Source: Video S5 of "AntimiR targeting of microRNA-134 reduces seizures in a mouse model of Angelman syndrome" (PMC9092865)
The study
The authors inject an antimiR oligonucleotide that inhibits microRNA-134 into mice lacking the maternal copy of Ube3a, test seizures and behaviour, and also apply it to human neurons made from a patient's stem cells.

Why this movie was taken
It is part of the basic description of the human cultures. A mixture of excitatory and inhibitory neurons was differentiated for about 6 weeks from induced pluripotent stem cells of an 11-year-old girl with Angelman syndrome (15q11.2-q13.1 deletion) and epilepsy. Live cells on glass coverslips were loaded with the calcium indicator Fluo-4 AM, which brightens when calcium rises, and filmed in imaging buffer with a 40x water immersion objective. No antimiR treatment or stimulus is described for this movie. Single panel; fluorescence intensity is shown in pseudo-colour (apparently dark blue low, through purple and red, to yellow high; no colour key is given). Images were acquired at 1 Hz; no clock is printed and playback speed is not stated. Scale bar 30 µm.

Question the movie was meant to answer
How does the calcium signal in these cells behave over time when they are left undisturbed?

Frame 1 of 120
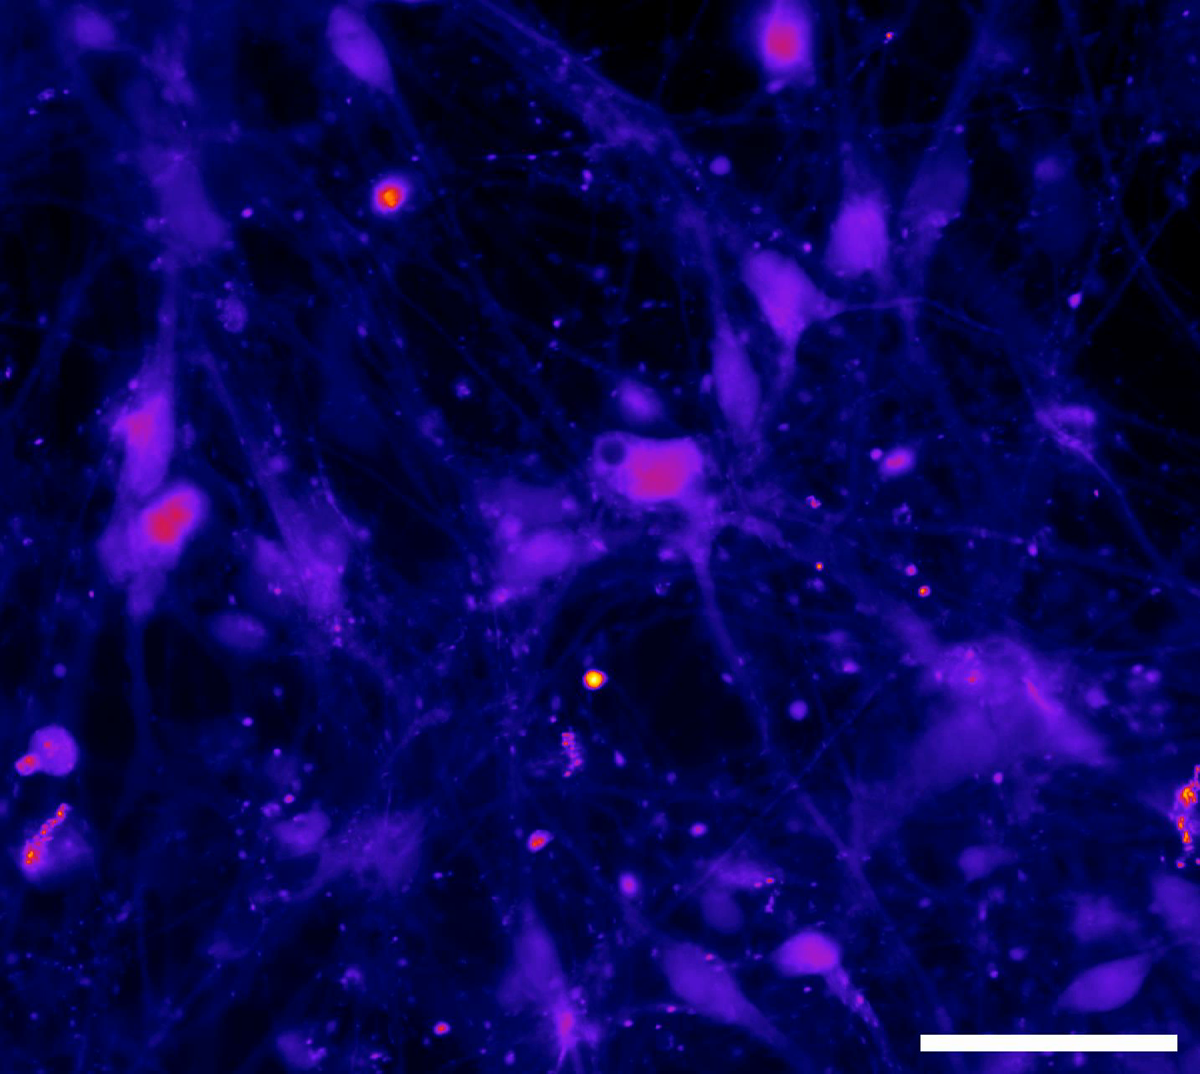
These are human neurons from a girl with Angelman syndrome, a mixed excitatory and inhibitory culture about six weeks into differentiation. Tapered somata send processes into a fine mesh of neurites through which they could contact one another, although Fluo-4 cannot show synapses, tell the two neuron types apart or exclude that some broad cells are glia, which also take up this dye well (PMC11727817). The 15q11.2-q13.1 deletion removes UBE3A along with a cluster of GABA-A receptor subunit genes, so both protein turnover and inhibition could be altered. The remaining paternal UBE3A is silenced only late: in another Angelman line this began near day 28 and was still incomplete at day 35 (PMC4971516), so some UBE3A may persist here.

In neurons generally, pumps and exchangers hold resting cytosolic calcium near 100 nM. Firing opens voltage-gated calcium channels, and NMDA receptors and internal stores can add more; clearance then takes seconds, so imaging at 1 Hz can catch bursts but not single spikes. The undisturbed recording asks whether these cells generate such transients themselves, and whether they do so together.

At this moment most somata carry a low to moderate, even signal, with a few brighter, including a large central neuron with a dark, probably vacuolar, inclusion. This is consistent with mostly resting cells, but Fluo-4 brightness also reflects dye loading and cell thickness, so one frame cannot identify active neurons. The small, intensely bright bodies are probably dying cells, fragments or dye trapped in organelles.

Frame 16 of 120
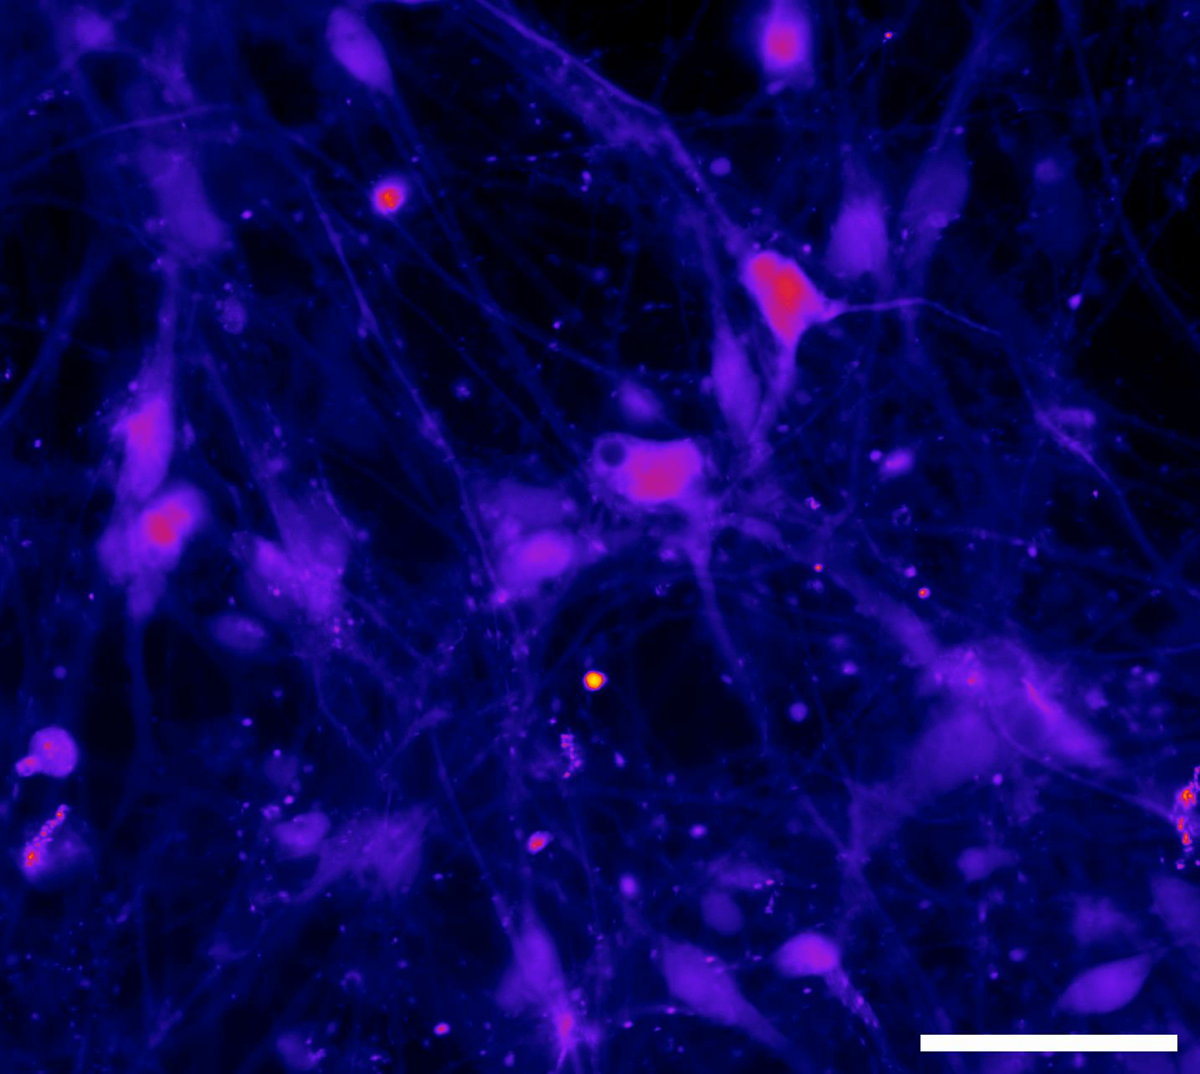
One neuron above the central cell is now generating its own calcium rise with no stimulus, the first strong rise in any soma. Its soma starts to brighten by about frame 9 and is still climbing at frame 16, and its processes brighten too, so calcium is increasing across much of the cell. If each movie frame is one 1 Hz image, the rise has already lasted about eight seconds, far slower than the jump expected from one brief burst. Sustained firing, with calcium entering faster than it is cleared, is a probable cause; release from internal stores could add to it or drive it.

The vacuolated central neuron and most other somata stay near their starting levels, so this is not a culture-wide synchronous event. A thin neurite reaching the neuron at the lower edge had already stepped up within one or two frames, by frame 4, and then held its level, so some neurite activity precedes the first strong somatic rise; the lower-edge soma itself only creeps upward. The small bright bodies dim meanwhile without spreading, as bleaching would make them do, and bleaching cannot brighten a neurite.

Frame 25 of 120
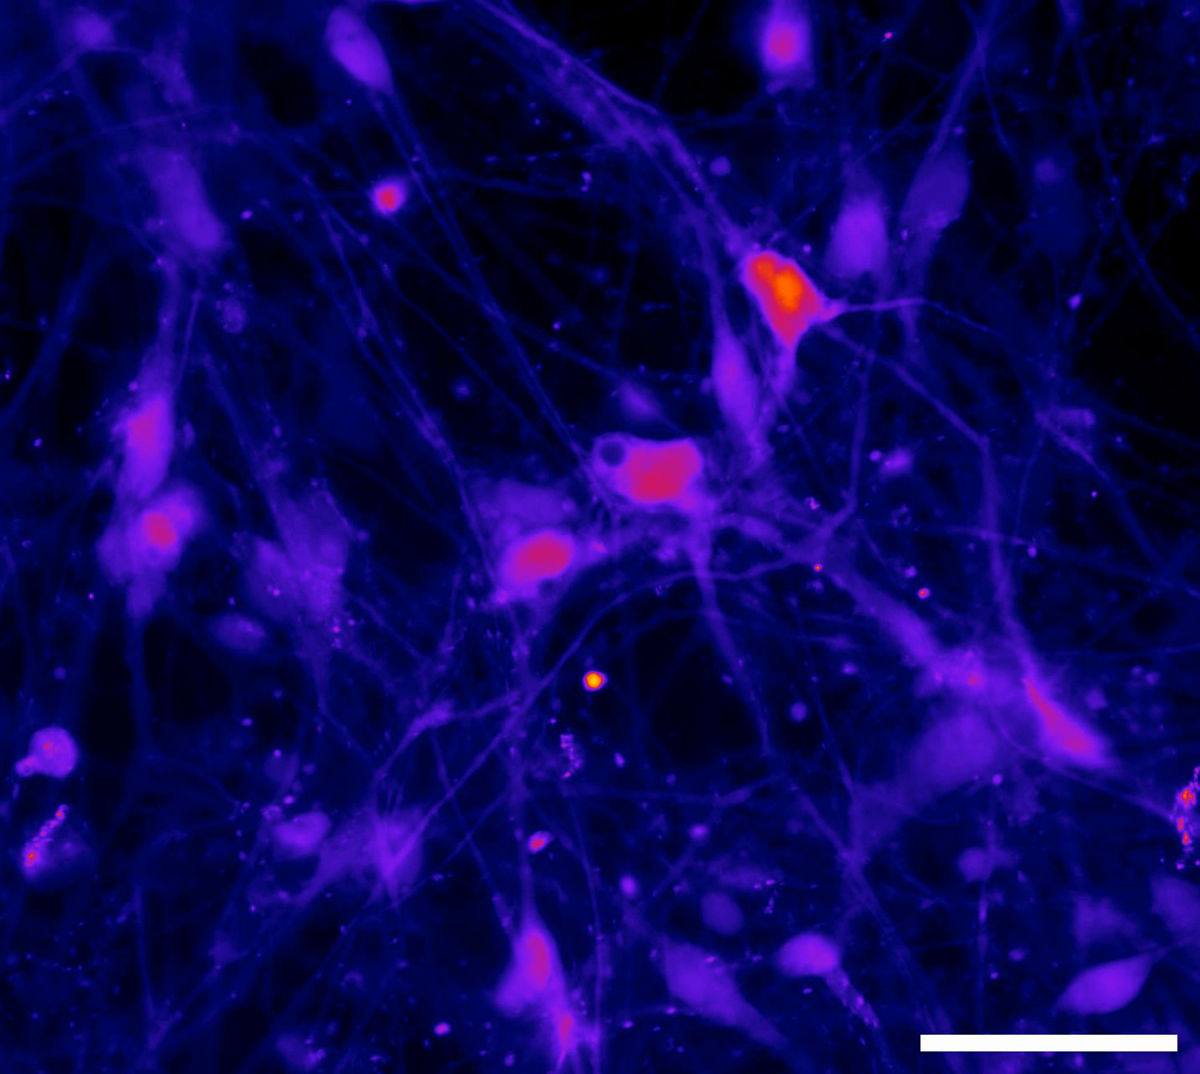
Activity now appears in a subset of the culture, with neurons joining over several frames rather than all at once. The first active neuron climbs until about frame 21 and then nearly holds a plateau, so calcium entry or release is probably now roughly balanced by pumps and exchangers. The neuron beside the vacuolated cell rises clearly by frame 25, as do the elongated neuron to the lower right and the one at the lower edge; the vacuolated neuron itself rises modestly.

Individual neurites also light up in turn. A swollen neurite beside the star-shaped cell at lower left nearly doubles its signal between frames 18 and 21 and has lost about half of that gain by frame 25, the quickest rise and fall so far and the one most like a burst of firing. A long process leading to the elongated neuron follows at frames 21–23, along tens of micrometres within about one frame, which suits spikes opening calcium channels throughout a neurite. Synaptic recruitment is plausible, but shared input or independent slow firing could produce the same stagger, and 1 Hz imaging cannot show which cell drives which.

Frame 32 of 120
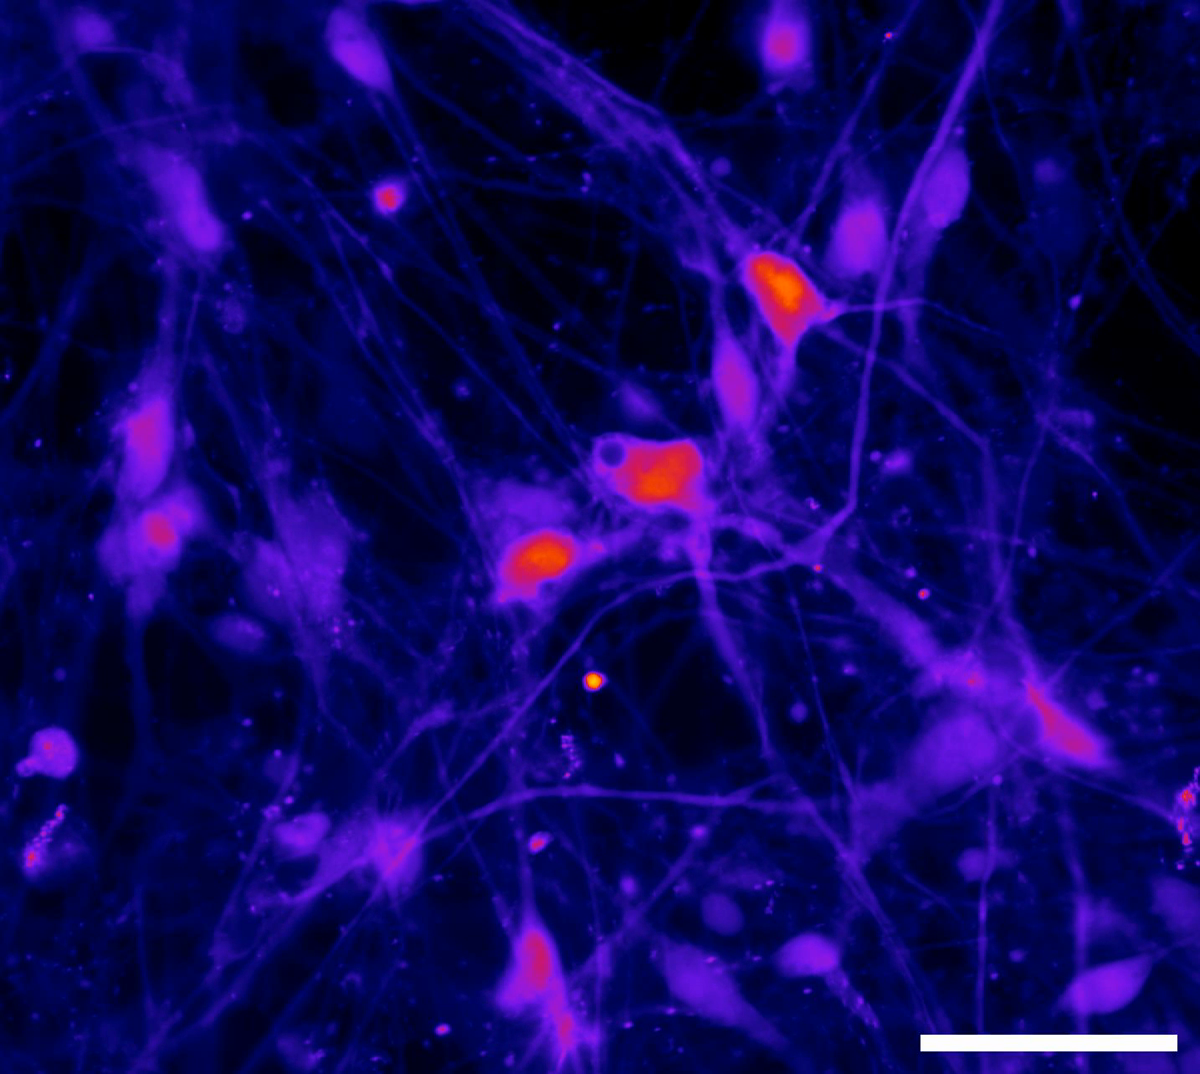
The vacuolated neuron now joins the active group in earnest: its modest rise steepens until its soma nears the level of the first active neuron, while its inclusion stays dark, as a dye-excluding vacuole would. Its neighbour climbs fastest up to about frame 29 and then levels off, while the vacuolated cell is still rising at frame 32. These cells overlap in a raised-calcium state they entered at different times. Prolonged depolarisation with repeated firing is a probable cause, but slow clearance, store release or stress from illumination could also sustain it.

One long process, running from the star-shaped cell past the small triangular cell and up to the upper-right somata, brightens in sequence. Its lower stretch reaches half its rise near frame 25, the triangular cell near 25.5, and the ascending stretch between frames 26 and 29.5, an advance of roughly 7 µm per frame; the outer upper-right soma then about doubles over frames 28–32. Spikes would cross this distance within one frame, so a slow wave of store release could contribute, since diffusion alone carries calcium only locally (PMC6045568). Different calibres along the process could also delay the upper part. By contrast, the process crossing from the star-shaped cell strengthens all along its visible length at frames 29–31, as firing would predict.

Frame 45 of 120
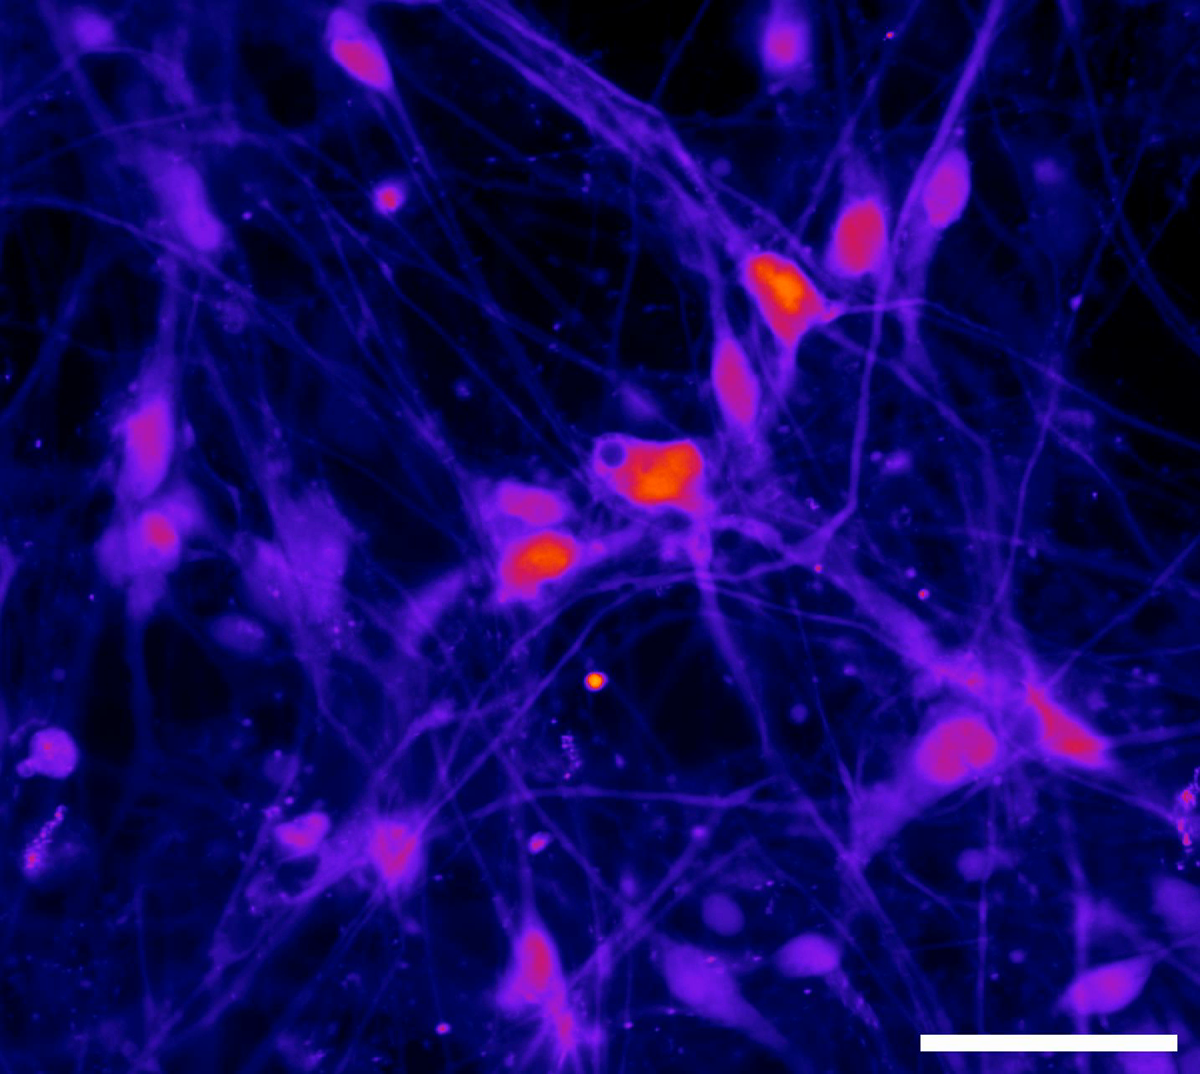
Recruitment broadens, and the upper-right pair of somata responds one after the other. The outer soma, already doubled by frame 32, peaks near frame 38 and then eases slightly, while the inner one climbs steeply through frame 45. The spindle-shaped neuron below the first active cell continues a slow climb. The star-shaped cell's soma completes by about frame 39 a gradual rise that began near frame 20, when neurites around it first lit up. The large soma beside the elongated lower-right neuron rises from about frame 33, and the cell behind the vacuolated neuron's neighbour and one at the upper left are clearly up by frames 43–45. These scattered, staggered onsets fit a slow build-up of network drive, though shared stress from illumination could also produce them.

The earlier active somata hold their plateaus, but the star-shaped cell's crossing process fades, as does the stretch of the long process nearest that cell; its upper part stays bright. Thin neurites have much membrane per volume, so pumps and exchangers can probably clear calcium there sooner once firing slows. Several left-hand somata barely change and the small bright bodies keep dimming, which argues against a field-wide brightening.

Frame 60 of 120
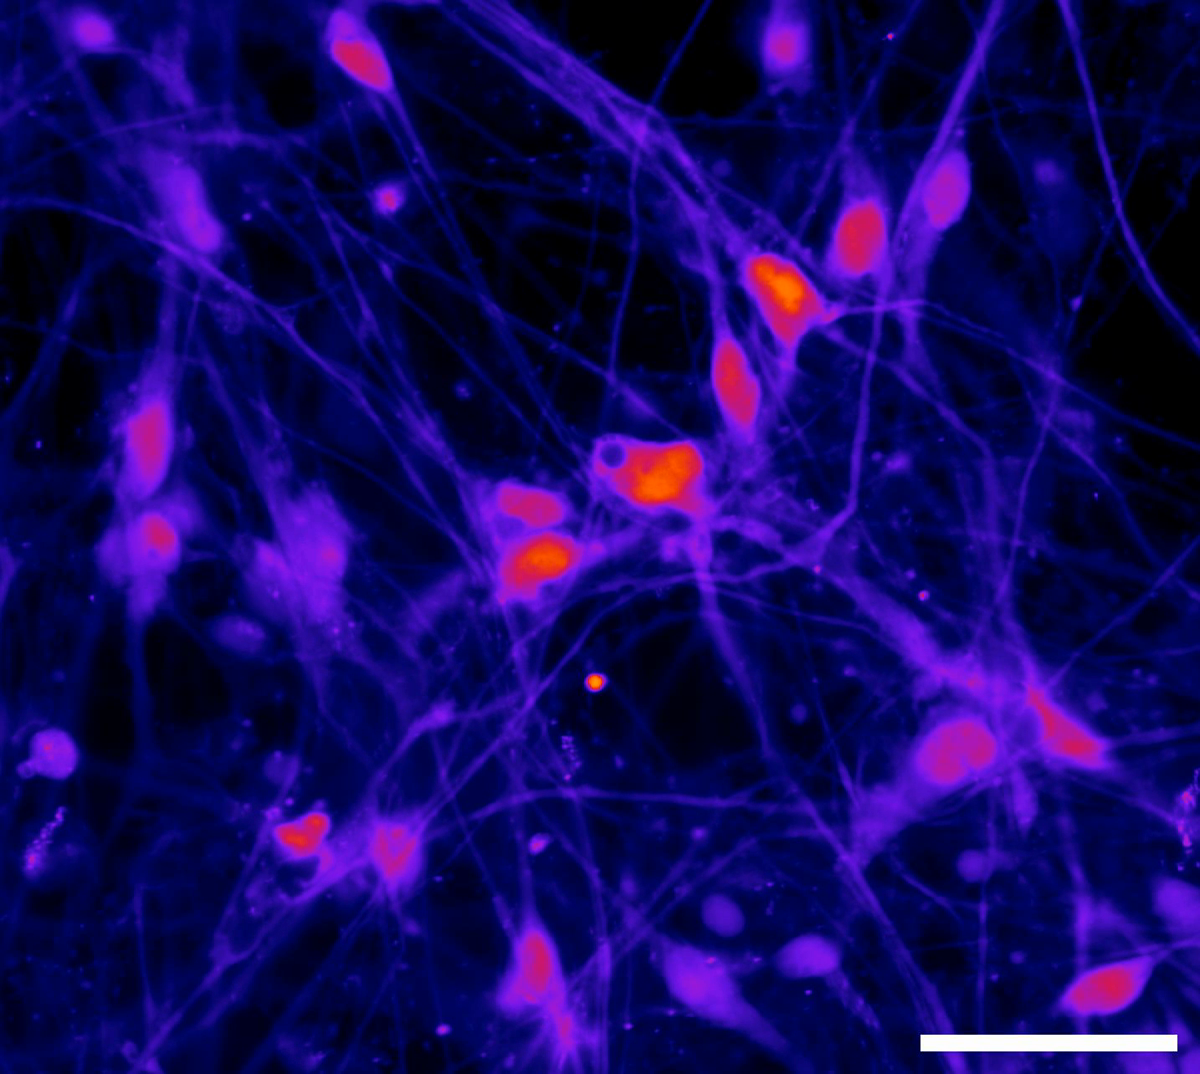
Recruitment reaches cells that had been quiet, while no soma that rose earlier visibly returns to its starting level. The small cell beside the star-shaped cell climbs steeply from about frame 47 and is among the brighter somata by frame 60, although the star-shaped soma itself barely changes. The spindle-shaped neuron at the lower right corner steepens later, from about frame 53, and is still rising at frame 60. Its distance from the small cell and its separate onset again argue against one synchronous burst. The outer upper-right soma dips slightly until about frame 55 and starts to rise again, so a raised level is not always a flat plateau.

A long neurite at the upper right edge brightens over frames 47–51 without a visible soma, probably an axon from a neuron outside the field. Its lower stretch leads its upper one by about two frames, so activity may be entering from the lower right. Additional left-hand neurites follow by frame 60.

The first active neuron and the vacuolated cell hold their plateaus. Such persistence suggests sustained calcium entry or slow clearance; rapid repeated transients could also fuse into it at 1 Hz. Altered inhibition could contribute, but this recording has no control to test that.

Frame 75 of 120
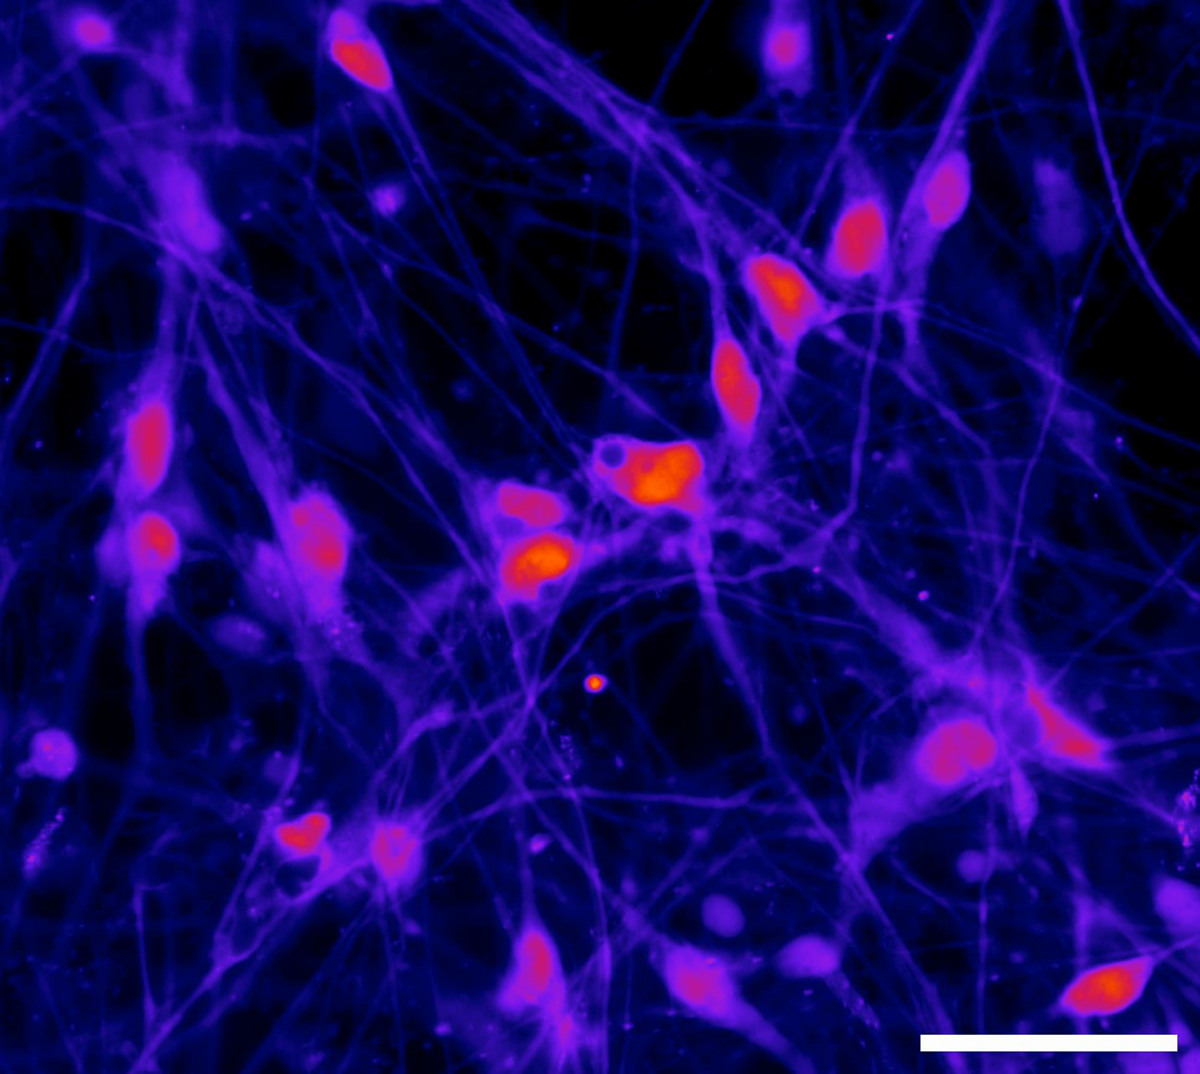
A broad left-hand neuron that had stayed quiet now takes calcium into its soma and its thick ascending process together. Both brighten gradually from about frame 61 to frame 75 and reach half their rise within two or three frames of each other. Spikes opening calcium channels throughout the cell would probably produce this pattern. The two somata beside it rise only slightly, while the spindle-shaped neuron at the lower right corner keeps climbing and the broad neuron near the lower edge rises modestly. A faint soma at the upper right also appears by about frame 73.

The first active neuron, from about frame 63, and the small cell beside the star-shaped cell have begun to decline, the first hint of recovery in early-recruited somata. Falling firing or store release would let pumps and exchangers gain on entry. The vacuolated neuron and its neighbour stay high, so clearance is not simultaneous either. The small bright bodies continue to bleach, but a quiet oval soma near the lower edge holds its signal, so dye loss alone is unlikely to explain the first neuron's fall of about 15%.

